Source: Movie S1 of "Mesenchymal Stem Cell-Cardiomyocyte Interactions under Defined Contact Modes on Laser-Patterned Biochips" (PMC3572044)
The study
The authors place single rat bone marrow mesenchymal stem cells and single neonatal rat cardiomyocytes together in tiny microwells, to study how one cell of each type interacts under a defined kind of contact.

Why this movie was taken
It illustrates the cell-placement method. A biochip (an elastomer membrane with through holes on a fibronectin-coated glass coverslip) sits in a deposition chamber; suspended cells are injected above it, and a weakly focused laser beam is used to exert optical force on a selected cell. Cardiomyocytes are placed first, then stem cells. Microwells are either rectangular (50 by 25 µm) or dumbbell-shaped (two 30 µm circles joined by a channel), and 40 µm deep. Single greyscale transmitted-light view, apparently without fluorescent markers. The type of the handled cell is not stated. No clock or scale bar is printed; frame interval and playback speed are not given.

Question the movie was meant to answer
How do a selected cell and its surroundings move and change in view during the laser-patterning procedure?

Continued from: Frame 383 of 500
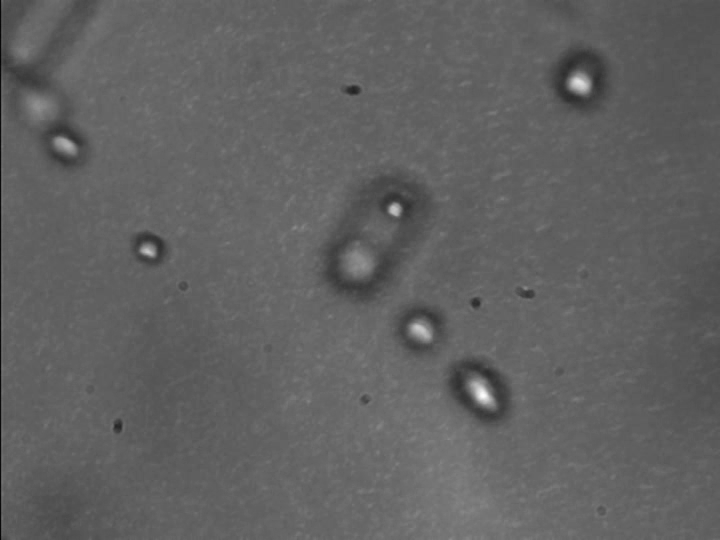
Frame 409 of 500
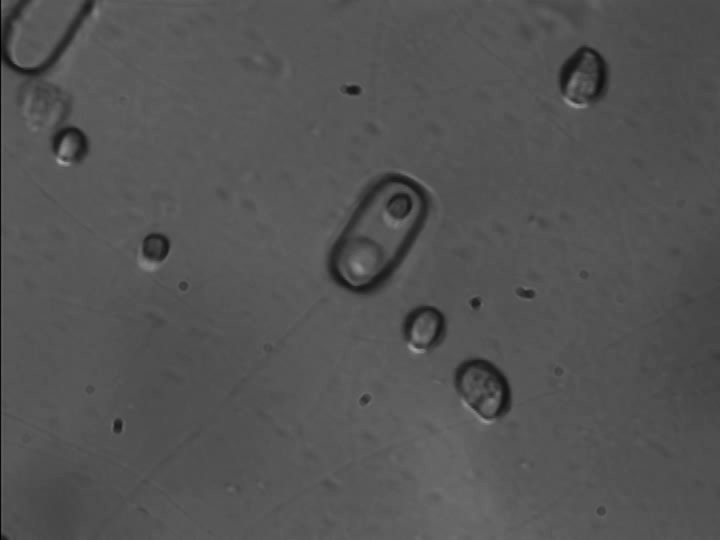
The newly placed cell has probably been released from the laser inside the resident's well. The grainy veil disappears and the cell stays put. Shortly afterwards the chip shifts by about a fifth of the cell's diameter, and this time the cell moves with it instead of lagging. The step is small, but it fits a cell no longer held optically and now sheltered by the walls.

At the end the focus moves to the well mouth and the stranded cells, whose bright cores give way to dark outlines and, in the largest, a granular interior. This is lensing, not a change in the cells. The placed cell becomes a fairly crisp disc in this plane while the resident stays soft. That supports the earlier view that the newcomer lies higher, so it probably still has to sink to reach the fibronectin on the well floor.

The newcomer looks smaller than the resident, though defocus inflates the resident's outline, so size cannot identify either type. A gap separates them, and neither shows spreading or contact.

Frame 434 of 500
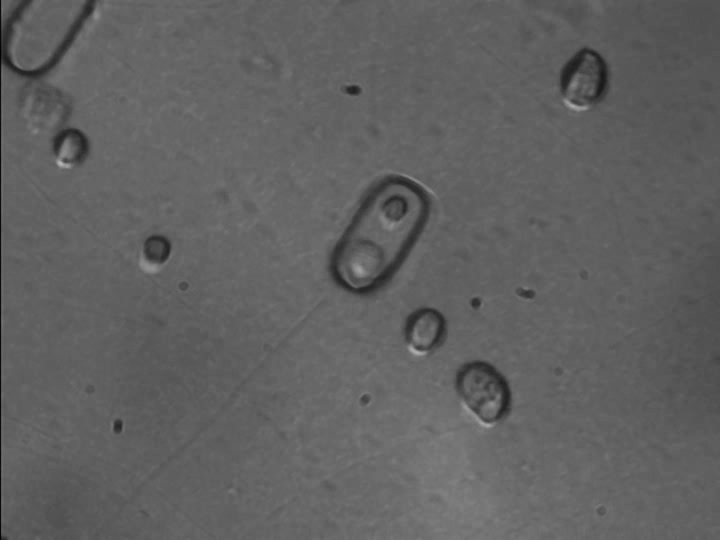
The newcomer is probably back under the laser's influence, so the release I described was only a pause. While no grainy veil is present, it keeps its place in the well and follows a very small chip drift, as a free cell sheltered by the walls would. When the veil returns at the very end, it jumps about a quarter of its diameter toward the well's midline and slightly toward the resident, while the walls, resident and stranded cells stay still. A stage move cannot explain this. A pull toward the beam axis can: the first handled cell jumped in the same way when the veil returned, and both came to rest at nearly the same place in view. The repeat makes a laser origin for the veil much more likely.

So easy a displacement means that integrins have not anchored the newcomer firmly. Its outline also softens slightly, perhaps from a small downward push, though the veil itself lowers contrast. The resident does not respond, probably because it lies deeper and off the beam; attachment is not required. Both cells remain round and separated in projection.

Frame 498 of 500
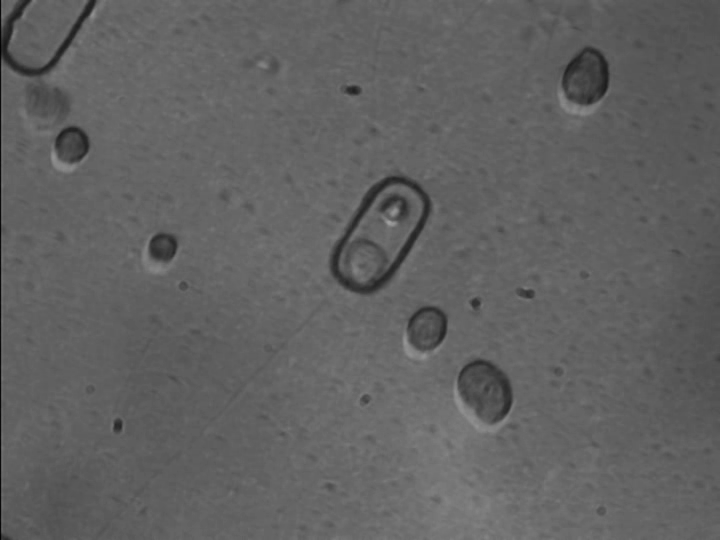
The newcomer is probably sinking deeper into the well, pushed down by the laser, pulled by gravity, or both. Over the first half of the interval its dark disc develops an increasingly bright core, while the walls, resident and stranded cells keep their focus, so the change belongs to this cell. Earlier, raising the focus gave the stranded cells bright cores, so the same change here, at steady focus, suggests it has dropped below the focal plane, although rotation could contribute. It barely moves sideways, as expected near the beam axis.

Late on, the stranded cells become even dark discs together, the resident's outline clears a little and the newcomer's core dims. The focus is probably following the newcomer downward, rather than these cells changing physiologically.

The movie thus ends with two rounded cells in one well, still separated in projection. Arrival on the fibronectin floor is not shown. Integrin adhesion, spreading and contact, if they follow, would come later, since spreading usually takes tens of minutes to hours.

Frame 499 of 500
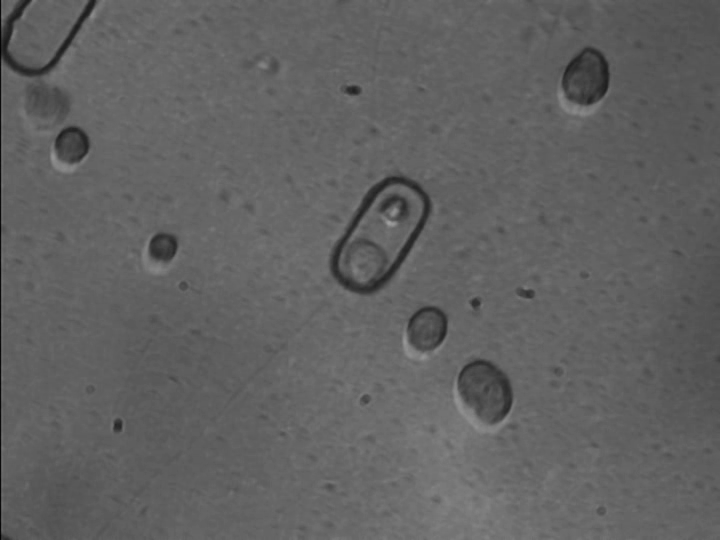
The two cells in the well do not visibly change over this single-frame step. The newcomer keeps its bright, off-centre core and its place near the end opposite the resident, and the resident stays round and softly focused. One frame is too short to reveal slow sinking, so this neither supports nor weakens the idea that the newcomer is still descending, and it cannot show whether the laser still holds it.

The pair therefore remains confined together but separated in projection, with no spreading or protrusions from either cell. The well walls now limit how far they can drift apart. Whether integrins later bind the fibronectin floor, and whether the two membranes then meet, lies beyond what this movie shows, as does which cell is the cardiomyocyte and which the stem cell.

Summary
Without matrix attachments, dissociated cells stay rounded and can be moved by light, flow and gravity. Two refractile cells begin above the chip (frame 1). The central one vanishes in a single step at frame 3, probably at a cut. The cell later at the well (frames 57–97) lies at nearly the same place in view and may be it, lowered along the beam. The other early cell never follows the laser; it stays suspended above the chip and drifts with the medium.

The handled cell jumps sideways just after the grainy veil returns (frame 76), then keeps its place while the chip slides past (frames 97–188). It crosses a resident cell lying deeper in the same rectangular well and stays at the opposite end by frame 214. Both cells then travel with the chip (frame 241), suggesting release.

A second suspended cell first drifts with the medium (frames 293–309), then resists a chip move of roughly ten diameters, more than 100 µm, to reach another occupied well (frame 370). After a pause it is pulled toward the midline and probably sinks (frames 434–498). Both cells remain round and apart in projection at frame 499.

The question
The movie answers the question partly. Lateral handling is clear: selected cells stay nearly fixed while wells, residents and stranded cells move (frames 97–188 and 319–370), whereas untrapped suspended cells go with the chip (frames 97–160 and 293–309). Twice a cell jumps when the veil returns while its surroundings stay still (frames 76 and 434), and both come to rest at nearly the same place in view. This most directly suggests optical pull, and that the veil marks the laser. After probable release, the first newcomer travels with its well (frames 235–262). Most changes in the surroundings' brightness and sharpness come from refocusing.

Depth is less certain, because sinking, rotation and refocusing can look alike; the best case is frames 434–476, where only the newcomer changes. The movie has no independent record of the laser, and shows neither arrival on the fibronectin floor nor spreading or membrane contact. Cell types cannot be identified, so the cardiomyocyte-first order cannot be checked.

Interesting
1. The final pair differs in size. If the well is 50 by 25 µm, the newcomer is roughly 11–12 µm wide and the resident nearer 19 µm (frames 409–499), whereas the first pair are both about 13 µm (frame 228). Different types are possible, but two residents of such unequal size, and defocus of the larger one, make this low confidence. Type-specific live labels and z-stacks would test it.

2. Handled cells slide within wells without visible tethering or lasting deformation (frames 76–214 and 434). I am fairly confident that firm adhesion is absent during those moves, but not why: the cells may not have reached fibronectin, or integrin bonds may be too young. Timed pulls on fibronectin and on a passivated floor, with and without integrin-blocking antibody, would separate these.

3. Stranded cells vary in size, and one tapers to a point (frame 499). This could reflect mixed types, early attachment or isolation damage; confidence is low. Viability dye, actin imaging and gentle flow would distinguish these. Such cells might also signal to the pairs, which could be tested by washing them away.

